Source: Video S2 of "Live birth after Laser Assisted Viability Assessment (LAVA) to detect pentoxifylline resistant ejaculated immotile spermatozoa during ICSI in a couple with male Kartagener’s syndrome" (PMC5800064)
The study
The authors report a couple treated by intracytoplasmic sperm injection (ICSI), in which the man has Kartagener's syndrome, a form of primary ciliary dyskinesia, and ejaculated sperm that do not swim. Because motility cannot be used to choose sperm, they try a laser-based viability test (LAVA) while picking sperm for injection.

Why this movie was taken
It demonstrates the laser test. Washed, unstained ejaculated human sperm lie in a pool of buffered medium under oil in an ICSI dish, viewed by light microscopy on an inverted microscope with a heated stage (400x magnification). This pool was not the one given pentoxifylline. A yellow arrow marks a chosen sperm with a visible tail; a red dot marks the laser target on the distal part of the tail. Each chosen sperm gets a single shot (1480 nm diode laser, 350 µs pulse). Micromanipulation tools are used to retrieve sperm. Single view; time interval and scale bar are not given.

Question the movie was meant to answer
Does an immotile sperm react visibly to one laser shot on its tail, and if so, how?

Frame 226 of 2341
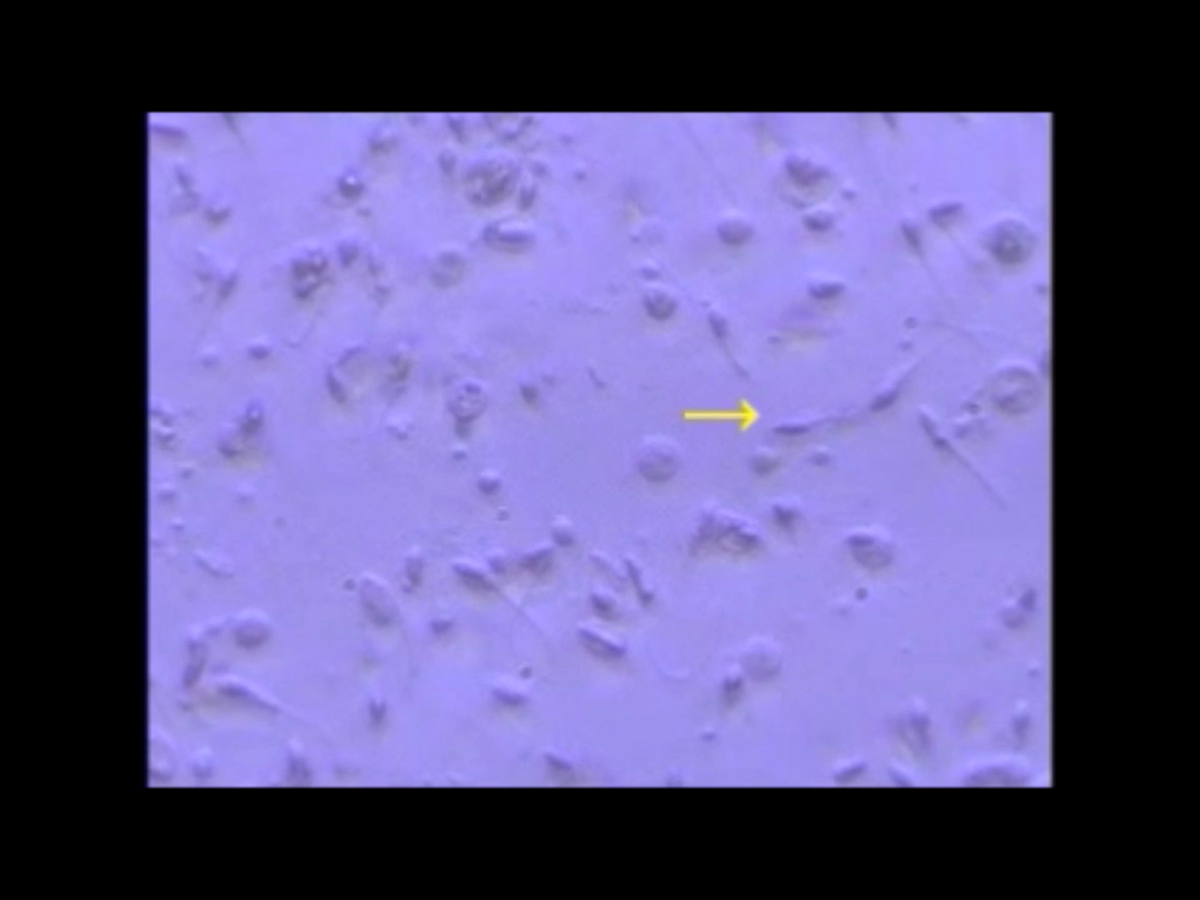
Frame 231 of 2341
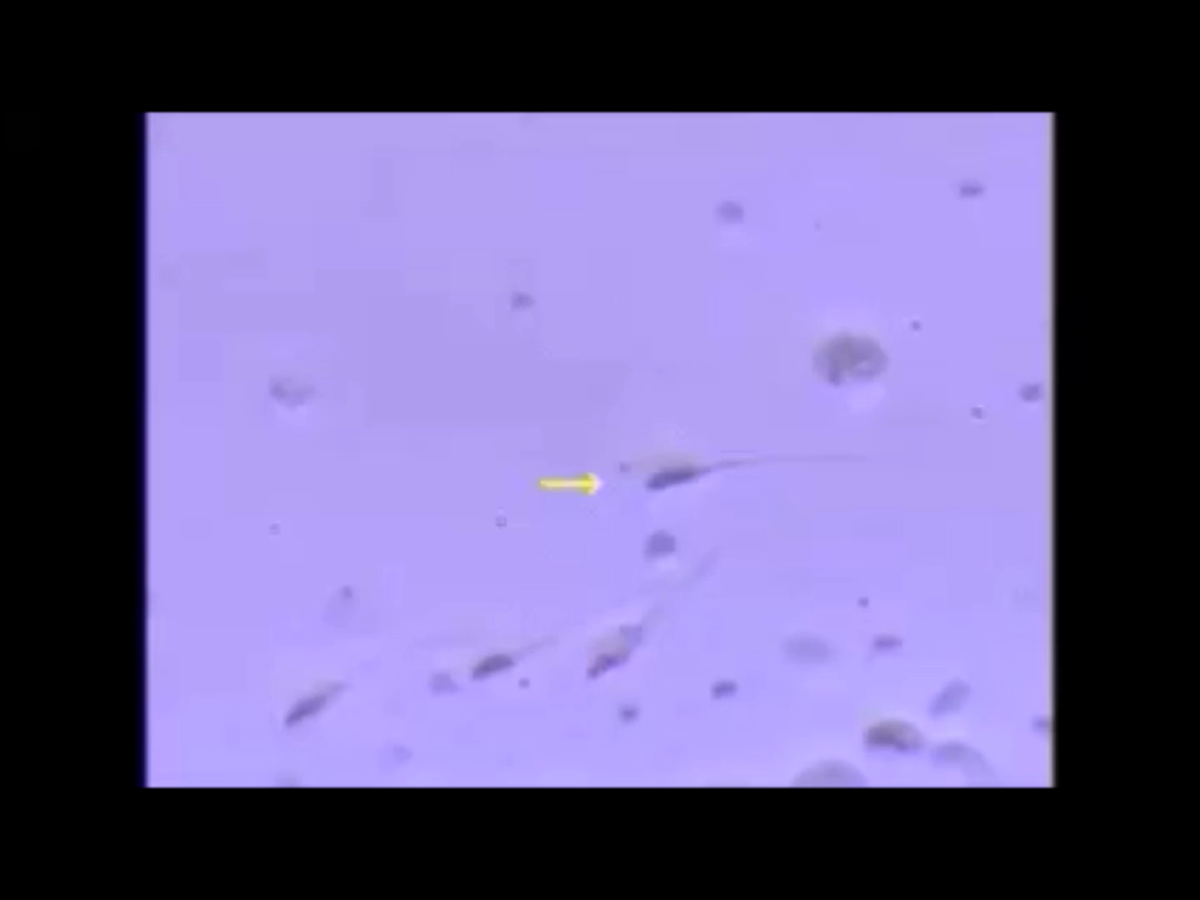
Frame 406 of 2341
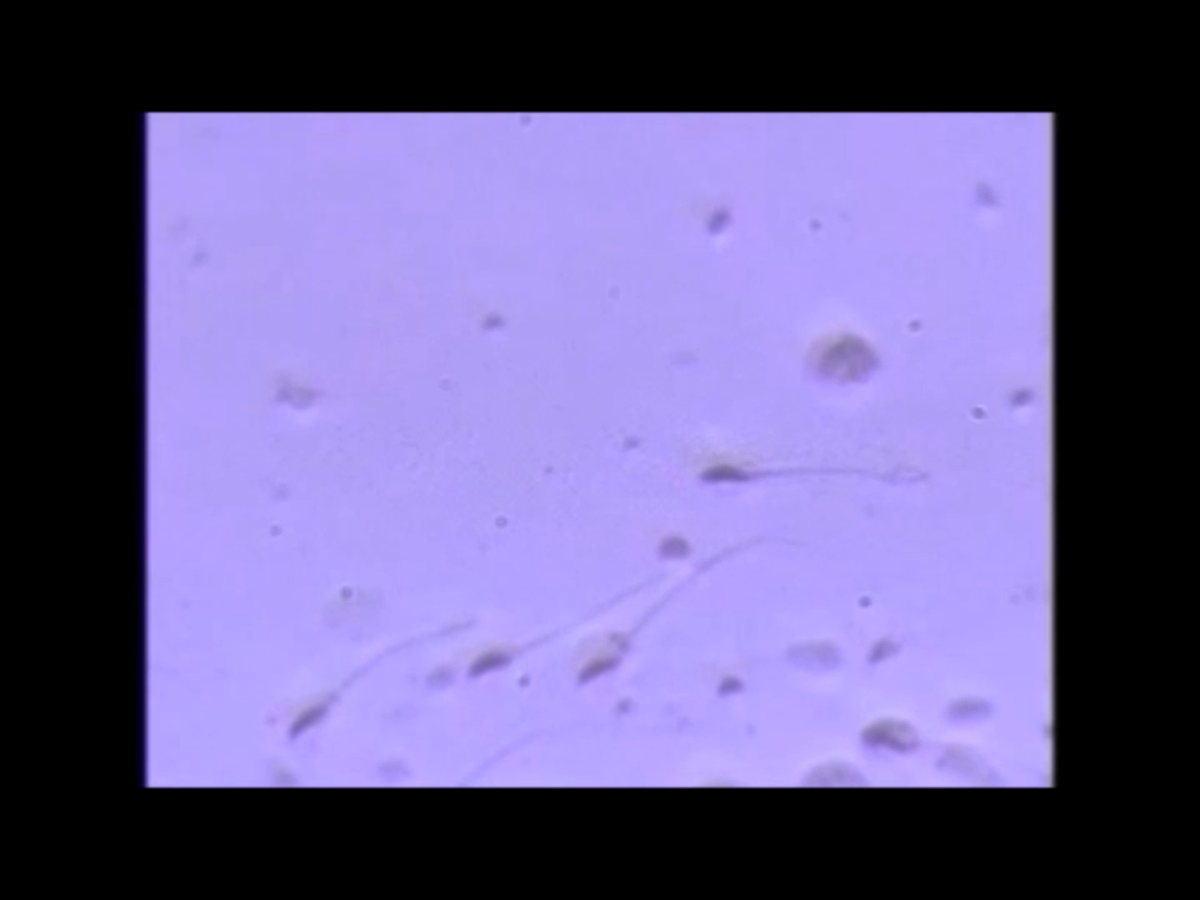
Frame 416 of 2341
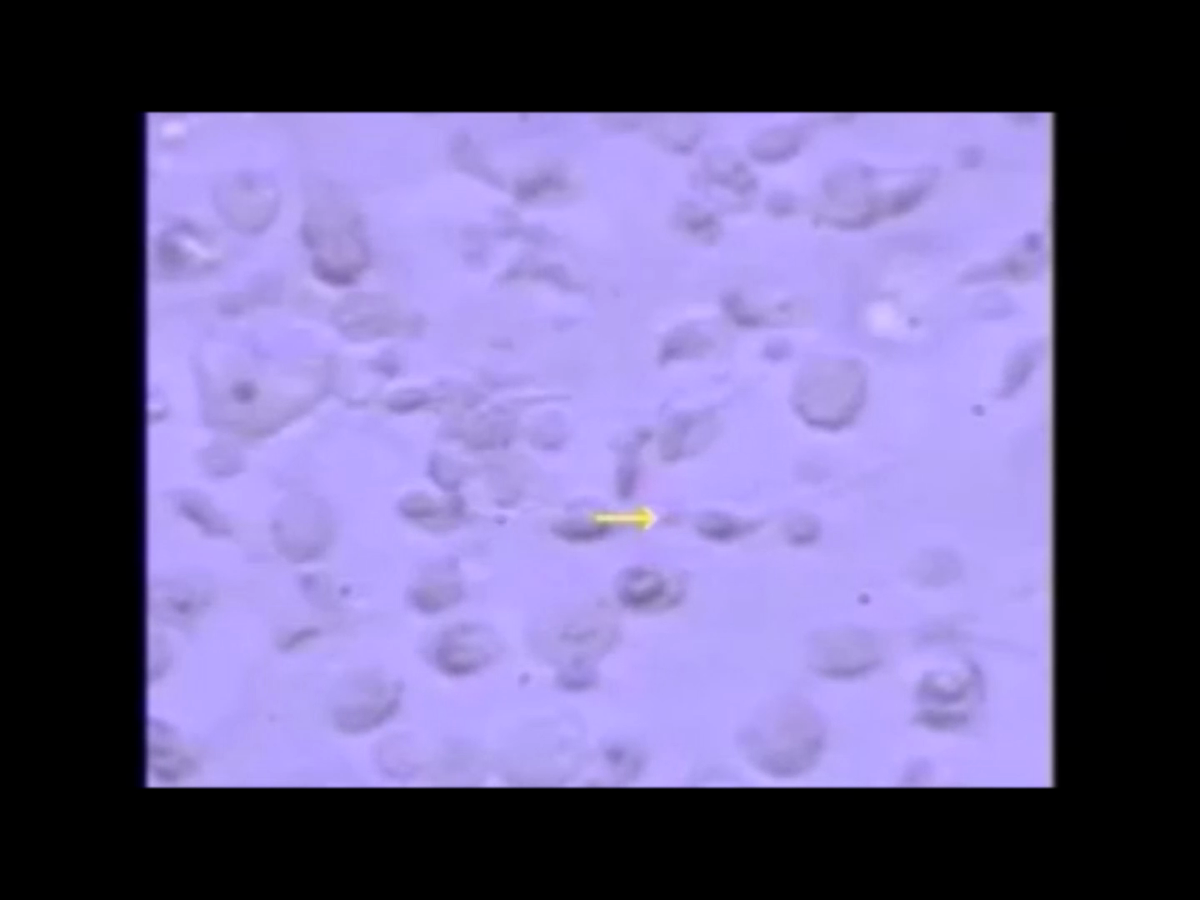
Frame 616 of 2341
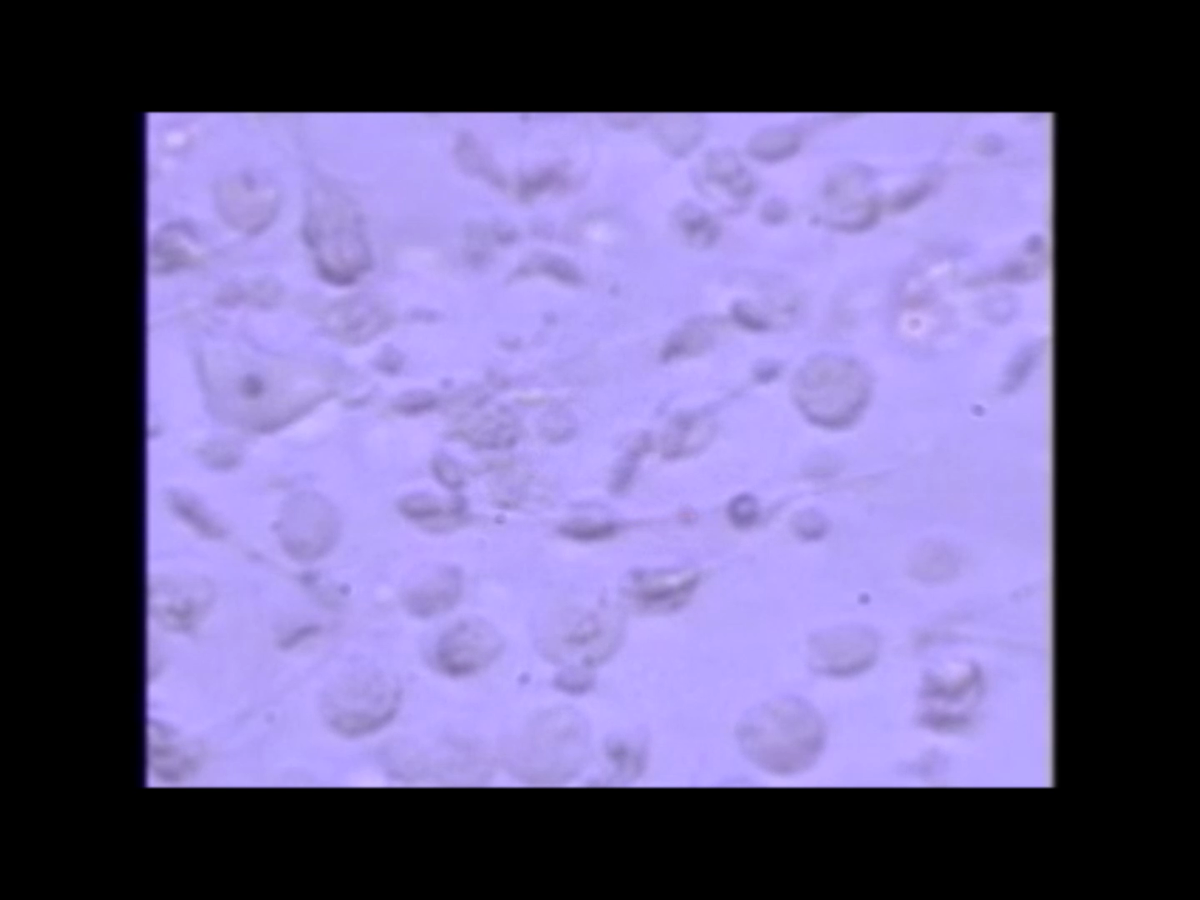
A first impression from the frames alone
Fast tailward pull followed by a much slower distal loop. The head is drawn about one head length tailward within about eight frames of the target. The far tail then bows, hooks and folds into a narrow loop over about ninety frames, with little further head travel, so most of the pull comes before the loop. A 350 µs pulse cannot directly drive the slow part. Two processes are plausible inferences: a rapid heat, membrane or axoneme event, then gradual water and ion entry or calcium-triggered residual dynein activity. Curling as a sign of life is known; separate fast and slow steps are less often considered and could make a more specific readout than a head jump.

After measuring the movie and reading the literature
Laser-shot sperm jerk first, tail tip folds later
In 2 of the 4 laser shots where the folding tail tip can be followed, an immotile human sperm first jerked almost a head length towards its tail and only later folded its tail end over, but in the other 2 the fold was already there within about 4-8 movie frames, and the paper already names both the jerk and the curl as signs of life.

What counts against the claim comes first. The movie has no killed sperm, no treatments and no stated frame rate, so it cannot test cause or viability. A numerical test for late tail-tip change failed on the known case and was discarded. Of four shots whose folding tip can be followed by eye, two show a delayed fold (285, 2281), and two show the fold within about 4-8 frames of the laser mark (1101, 1793).

The first reader's sequence is nonetheless real. After the mark at frame 285 the head moves about 44 px, nearly a head length, by frame 293, while neighbours move about 3 px or less. The straight tail becomes a shallow S, then hardly changes: the traced tip stays between 971 and 979 px until about 317. From about 321 the end bends up, is hooked by 333-341, and closes to a loop by about 377-389. The slow part is therefore a pause followed by folding, rather than ninety frames of folding. The later 11 px head creep is close to control drift. Shot 2281 is similar: the head jumps about 43 px at once, and the tip hooks at about 2297-2321 and lies folded back by 2329.

Head movement followed the shot in 15 of 15 usable tracks of 17. Ten of 15 were mostly complete by 12 frames, four were gradual, and one had two steps. The shots are chosen demonstrations, so these are not population rates.

Mechanism is inference. The paper lists curling and sudden head displacement as alternative signs of viability and suggests membrane injury or irritation. A rapid shape change followed by swelling-driven coiling of variable delay fits, but so does one injury process of variable speed. Residual dynein activity, one of the first reader's suggestions, is unlikely: the patient's sperm are reported to lack dynein arms (Fig. 2) and he carries a homozygous ZMYND10 mutation. Fig. 3 is a dye test without laser.

The nearest paper opened, PMC5703581, found coiled tails in 94% of end-piece hits and calls the coiling immediate, which matches 1101 and 1793 better than 285. What remains new is narrow: in two shots, the head jump came tens of frames before the distal fold. I score it a new case of a known kind. Tracking at full frame rate in live and killed sperm, at several osmolarities, would decide whether the delay carries information.

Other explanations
1. One injury process of variable speed: a stuck or tense tail is released and coiling shows once swelling passes a threshold (about 25%). For: fold timing ranges from about 4-8 frames (1101, 1793) to tens (285, 2281); 4 of 15 heads are gradual, and 1889 slides past debris. Against: an abrupt step then near-rest in 285.
2. Residual calcium-triggered dynein activity (about 5%). For: the whole tail changes curvature within a few frames (2277-2285). Against: reported complete absence of dynein arms, homozygous ZMYND10 mutation, and no response to pentoxifylline.
3. Photothermal response that dead sperm would share (about 5-10%). No verified dead, shot sperm is in the movie; a review says presumed dead sperm do not react.
4. Drift, splice, pipette or compression (under 5% for 285). Neighbours are still, no splice, no tool seen. Compression could hide a few frames of faint tail motion.

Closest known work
Nearest opened: PMC5703581 (passages). Infra-red laser on human sperm; end-piece hits gave 'immediately formed' coiled tails in 94% of 201, principal-piece hits a sharp bend in 8%. Same outcome and same dependence on a distal target; differs in that it reports end-point morphology, with no time course or head movement in the passages read.
PMC5800064 (source, opened): same two reactions as alternatives, no kinetics.
PMC5604404, PMC8507098, PMC10728578 (opened, passages): curling as a yes/no viability test; no kinetics in the passages read.
Aktan et al. 2004, the origin of the method, was not opened and is known only through these citations.
Left as new: the observation that the head jump can precede the distal fold by tens of frames, in 2 shots, in sperm reported to lack dynein arms. Six searches aimed at kinetics or mechanism found no such account in the open literature; paywalled work was not covered.

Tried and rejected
Image-difference test of late distal change in 15 shots with control patches: failed on the positive control 285, discarded. Correlation with frame 301 in shot 285: the control patch decayed too (0.90 to about 0.65), so it is not used alone. Head tracks 781 and 1253 excluded, and late points of 85 mis-tracked. Late head creep in 285 as a second pull: rejected, near control drift. My first view of 2281 as single-step was wrong; closer frames show a late tip fold. Shots near 1889 and 2149 lack a visible red dot in the kept frames, so their timing is approximate, which weakens 1889 as a gradual case; no shot could be timed near 1517. S1 rejected as a tail control. Fold readings in 1101, 1793 and 2281 are by eye.

